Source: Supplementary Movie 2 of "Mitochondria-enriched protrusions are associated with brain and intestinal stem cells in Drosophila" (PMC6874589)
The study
The authors use electron microscopy, fluorescence microscopy and live imaging to examine neural stem cells (neuroblasts, NBs) in the brains of young Drosophila larvae. These cells stop dividing in late embryos and are reactivated after the larva feeds; activated NBs divide asymmetrically. Quiescent ones carry a single thin protrusion. The authors study the organelles and microtubules of these cells.

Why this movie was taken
It shows an activated NB, for comparison with neural stem cells that have a protrusion. It is confocal live imaging of a dissected larval brain, without drug treatment. The driver insc-gal4 expresses two green markers: EB1-EGFP, which binds growing microtubule plus ends, and CD8-GFP, which marks cell membranes. Both appear in one greyscale channel. Single panel; the large cell is labelled NB and the frame is labelled EB1. Scale bar 3 µm. The frame interval is not stated, and no clock is visible in the frames seen. Whether this larva was fed or starved is not stated.

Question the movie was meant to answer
How do EB1-marked microtubules and the centrosomes behave over time in an activated neuroblast?

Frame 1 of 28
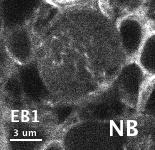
An activated neuroblast is a large stem cell that divides asymmetrically, renewing itself and budding off a smaller daughter. Its microtubules serve as interphase tracks and later form the spindle. EB1-EGFP rides only on growing plus ends, so moving comets will report where microtubules start and which way they grow, while CD8-GFP outlines membranes in the same channel. In cycling larval neuroblasts, other work shows that one centrosome stays active at the apical cortex through interphase, while its partner is inactive and wanders until it matures in prophase (PMC7433902, PMC10074082). The movie asks how that organisation plays out here.

This neuroblast is rounded, roughly 8-9 µm across, much larger than the cells packed around it, and shows no thin protrusion in this plane. Short EB1 streaks and dots lie scattered in its interior, some aligned in a broken line leading toward a diffuse bright patch at the cortex. That patch could be an active centrosome, but overlapping membrane could also produce it. A smoother, comet-poor area lies on the far side of the line, but its background signal matches the rest of the cytoplasm, so it is not an obvious EB1-excluding nucleus. The plane may miss the nucleus, or its envelope may already be open. With no bipolar spindle in view, interphase or the start of mitosis is likely, but the stage is not shown. A single frame cannot give growth direction.

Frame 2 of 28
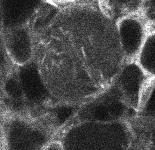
The neuroblast's microtubules are turning over between frames, and the case for an active centrosome at the cortex is stronger. The diffuse patch now contains a compact EB1-bright focus just inside the membrane. Short streaks fan from around it into the cytoplasm, and the broken line still runs from it toward the middle of the cell. This is what a nucleating centrosome would produce, though membrane signal still overlaps it.

On that line, the leading streak lies about half a micrometre farther from the focus and looks longer. If it is the same comet, its plus end is growing away from the cortex, but two frames cannot exclude a new comet on the same path.

On the opposite side of the cell, EB1 streaks have changed position and point in mixed directions, without an obvious second focus. They could be plus ends arriving from the cortical centre or microtubules started elsewhere. The cell stays round, without a spindle.

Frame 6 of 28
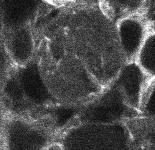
The cortical focus behaves like a persistent microtubule-organising centre, very probably the active centrosome. It stays just beneath the same stretch of membrane through every frame while the EB1 streaks around it change. Its excess signal over the cytoplasm is now about 40% greater than at the start, and it ends as a sharp hub with one arm running into the cytoplasm and others along the cortex. CD8-GFP probably contributes to the cortical arms.

The inward path stays occupied while its individual streaks change, as if successive plus ends follow a microtubule bundle. A separate streak appears deeper in the cell, about 2.5 µm from the hub. Most comets change too much between frames to link reliably, so outward growth remains an inference.

On the opposite side, scattered dots give way to longer streaks around a small dark pocket, perhaps an organelle, without a convincing second centrosome. Comet-poor areas flank both sides of the inward path, yet both keep ordinary cytoplasmic brightness, so a nucleus still cannot be placed in this plane. No spindle forms.

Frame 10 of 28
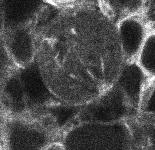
The cortical focus now shows much better evidence of nucleating microtubules and sending their plus ends into the cell. Two EB1-marked streaks start near it and, a frame later, sit farther out along the same lines, one by about 0.6 µm and the other by roughly 1 µm. The farther one has separated from the hub, as expected of a growing end leaving its origin. A fainter spot nearer the middle of the neuroblast also steps away from the hub over three frames. New comets replacing old ones remain possible, but the shared direction favours outward growth.

The hub stays at the same cortex, though it ends broader and less sharp, perhaps through comet crowding or a slight focus change.

On the opposite side, a branched bright cluster persists while its shape changes, so I would now keep a second centrosome open as a possibility. Converging comets or CD8-GFP-labelled internal membrane could explain it too. The cell remains round, with no spindle.

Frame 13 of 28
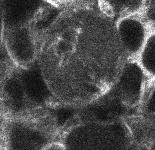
The cortical organising centre grows brighter while the long plus-end tracks leaving it thin out, so the lull in the array is not a simple loss of the centre. The inner EB1 streak advances about 0.9 µm from the hub in one frame, strengthening the case for outward growth. It then persists as a fainter line reaching back toward the hub, where a new streak has probably started. The neighbouring streak also extends away from the hub before fading. By the last frame both paths are nearly empty, with only short, diffuse streaks beside the hub. Those plus ends have either stopped growing, losing EB1, or left the focal plane. The hub's excess signal over the cytoplasm meanwhile rises by about a third, as if more short plus ends or EB1 gather at the centrosome, although a hub moving into focus would look similar.

On the opposite side, the branched cluster resolves into broken segments around two neighbouring dark pockets, each roughly 1 µm wide, and one compact spot remains at the edge of the second pocket. This makes a single large aster there less likely: CD8-GFP-labelled internal membrane, or microtubules skirting organelles, fits better, but the compact spot leaves a small centrosome possible. Surrounding cells change only gradually, so no sudden refocusing explains the lull. The neuroblast stays round, without a spindle.

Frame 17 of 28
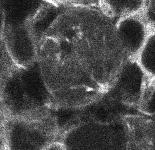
The cortical hub's array stays sparse for three frames and then refills abruptly, supporting the view that the lull did not mean loss of the organising centre. Only faint EB1 streaks appear at first, on the inward path. Thin, gently curved lines then run from the hub in two directions, one toward the cell's middle and one roughly parallel to the nearby cortex. The hub itself stays bright; it spreads along the membrane and by the last frame is compact again.

As it tightens, the cortex-parallel path gains a very bright EB1 patch about 1.2 µm from the hub, with a faint streak reaching about 3 µm. The patch lies just beyond the lobe that the hub showed on that side a frame earlier, so it is probably a cluster of plus ends that has just left. A small separate organising centre is less likely, but one frame cannot exclude it.

On the opposite side, the dark pockets persist while a curved line appears around a neighbouring rounded region, again suggesting microtubules or CD8-GFP membrane skirting organelles rather than a radial aster. The far cell border also sharpens, so a focus shift may contribute. No spindle forms.

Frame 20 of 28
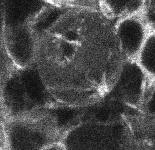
The cortical hub launches a train of plus ends across the neuroblast, then starts a new burst. The very bright EB1 patch beside the hub does not stay put: it moves outward by roughly half a micrometre per frame while stretching into a chain of weaker streaks. The leading streak advances faster, by nearly a micrometre per frame, and approaches the far cortex before the path fades. This fits several plus ends launched together on overlapping microtubules, spreading out because they grow at different rates. It argues against a separate organising centre there, since such a centre would probably have held its place.

By the last frame the hub shows a true aster, with short arms radiating into the cytoplasm and along the cortex, and its excess signal over the cytoplasm has risen by another fifth. An active interphase centrosome would look like this; so would one gaining nucleating material before mitosis, and EB1 alone cannot separate them.

On the opposite side, fragments join into a bright line of about 3 µm between two dark pockets, with a compact bright spot toward its outer end. EB1-decorated microtubules or CD8-GFP membrane skirting organelles could produce the line. No clear aster surrounds the spot, though a weak second centrosome is possible. No spindle forms.

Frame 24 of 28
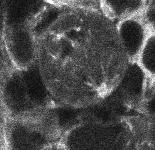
The cortical hub keeps nucleating microtubules in several directions, with new growth starting before the last group has cleared, so the refilled array looks sustained rather than a single burst. One EB1 streak, nearly parallel to the nearby cortex, leaves the hub and moves out by about half a micrometre per frame until it thins and fades. A second streak appears mid-cell for one frame on a line pointing back to the hub, but with no earlier position its origin and direction stay unknown. By the last two frames a new stub has emerged and moved outward, while the arm pointing into the cell lengthens and then separates from the hub. This repeated outward movement further supports plus ends facing away from an active centrosome.

On the opposite side, the bright line between the dark pockets breaks up, but one compact focus beside them stays put in all four frames while the streaks around it change. It lies about 6.4 µm from the hub and briefly matches it in peak brightness. A fixed point amid turning-over comets is what a second centrosome could look like, so I would reopen that possibility. Other compact spots lie nearby, and CD8-GFP-labelled membrane or EB1 gathered where microtubules meet between the organelles could do the same. No convincing aster surrounds it, and no spindle forms.

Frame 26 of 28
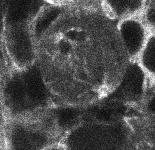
The cortical hub sends its latest plus ends deep into the neuroblast as a spreading fan, so one active centrosome can supply much of the cytoplasm with microtubules. The EB1 streak that had separated from the hub keeps moving away, about half a micrometre per frame, and fades as it goes. A fainter neighbouring track extends toward mid-cell, becoming a thin, slightly bent line. A short arm on the hub's cortical side is followed by curved streaks farther out beneath the membrane, probably plus ends bending along the cortex. The hub's inward stub brightens, then thins, so nucleation continues. The hub finishes broader with a dimmer middle, perhaps new plus ends surrounding the centrosome, although noise could produce this; its overall signal holds at the higher level.

On the opposite side, smaller spots dim and the dark pockets remain, one rounded and one drawn out. The compact focus beside them keeps its place, now with a more ragged outline. It remains a candidate second centrosome, but without a clear aster it could equally be membrane or clustered plus ends beside organelles. Nearby outlines shift slowly, so focus drift may contribute. No spindle forms.

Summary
An activated neuroblast runs much of its visible microtubule growth from one active centrosome, very probably the focus docked beneath the cortex. That focus nucleates microtubules whose growing plus ends, marked by EB1-EGFP, travel into the cytoplasm and along the cortex. The frame interval is unknown, so times are frame numbers; frames 27-28 are blank.

The hub was a diffuse patch in frame 1 and sharp by frame 6, and it stayed at the same cortex throughout. Its signal above the cytoplasm more than doubled, mostly in frames 1-6, 10-13 and 17-20, while the cytoplasm stayed level. In frames 8-11, streaks moved away from it by about 0.5-1 µm per frame. The array was sparsest in frames 14-16 and refilled in frames 17-18. A train of plus ends then crossed the cell, and a clear aster stood at the hub in frame 20. Outward growth continued to frame 26, at about half a micrometre per frame. On the opposite side, bright signal rearranged around two dark pockets, and one compact focus held its place in frames 19-26. The cell stayed round, with no protrusion in this plane and no spindle.

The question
The movie answers partly. It shows well that an activated neuroblast has a persistent cortical organising centre (frames 6, 20 and 26) and that EB1-marked plus ends grow mainly away from it (frames 8-11, 17-20 and 20-26). The array varies while the centre persists (frames 10-18).

It does not settle how both centrosomes behave. No centrosome marker is present. The fixed focus about 6.4 µm from the hub could be the second centrosome, but it has no clear aster, and an inactive centrosome could also be unseen or outside the plane. CD8-GFP shares the channel, so some bright structures may be membrane. No EB1-poor nucleus is visible in this plane, so interphase is likely but not shown. Growth speed cannot be calculated, many comets cannot be linked between frames, and apical identity is not shown.

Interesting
First, the hub brightens as its long tracks thin out (frames 10-13), stays bright through the sparse period, then brightens again as they return (frames 17-20). The centrosome may be gaining nucleating material, as centrosomes do on entering mitosis, while release of long microtubules comes in bursts. Slow focus drift could contribute. Confidence is high that both changes occur, low on cause. Fast volumetric imaging of EB1 with a γ-tubulin or Centrosomin marker, followed into mitosis, would test it.

Second, the fixed focus opposite the hub (frames 19-26) may be a second, weaker centrosome. In other larval neuroblasts the partner centrosome is inactive in interphase and matures in prophase near the basal cortex (PMC7433902). Confidence is good that the focus persists, low on identity. A centriole marker such as Asterless would decide.

Third, the dark pockets beside that focus gain bright, changing borders (frames 13, 20 and 26). They could be vacuoles or other organelles skirted by microtubules, or CD8-GFP membrane compartments. I am fairly sure the borders change, unsure of their identity. Organelle markers, EB1 imaged without CD8-GFP, and microtubule depolymerisation would separate these possibilities.

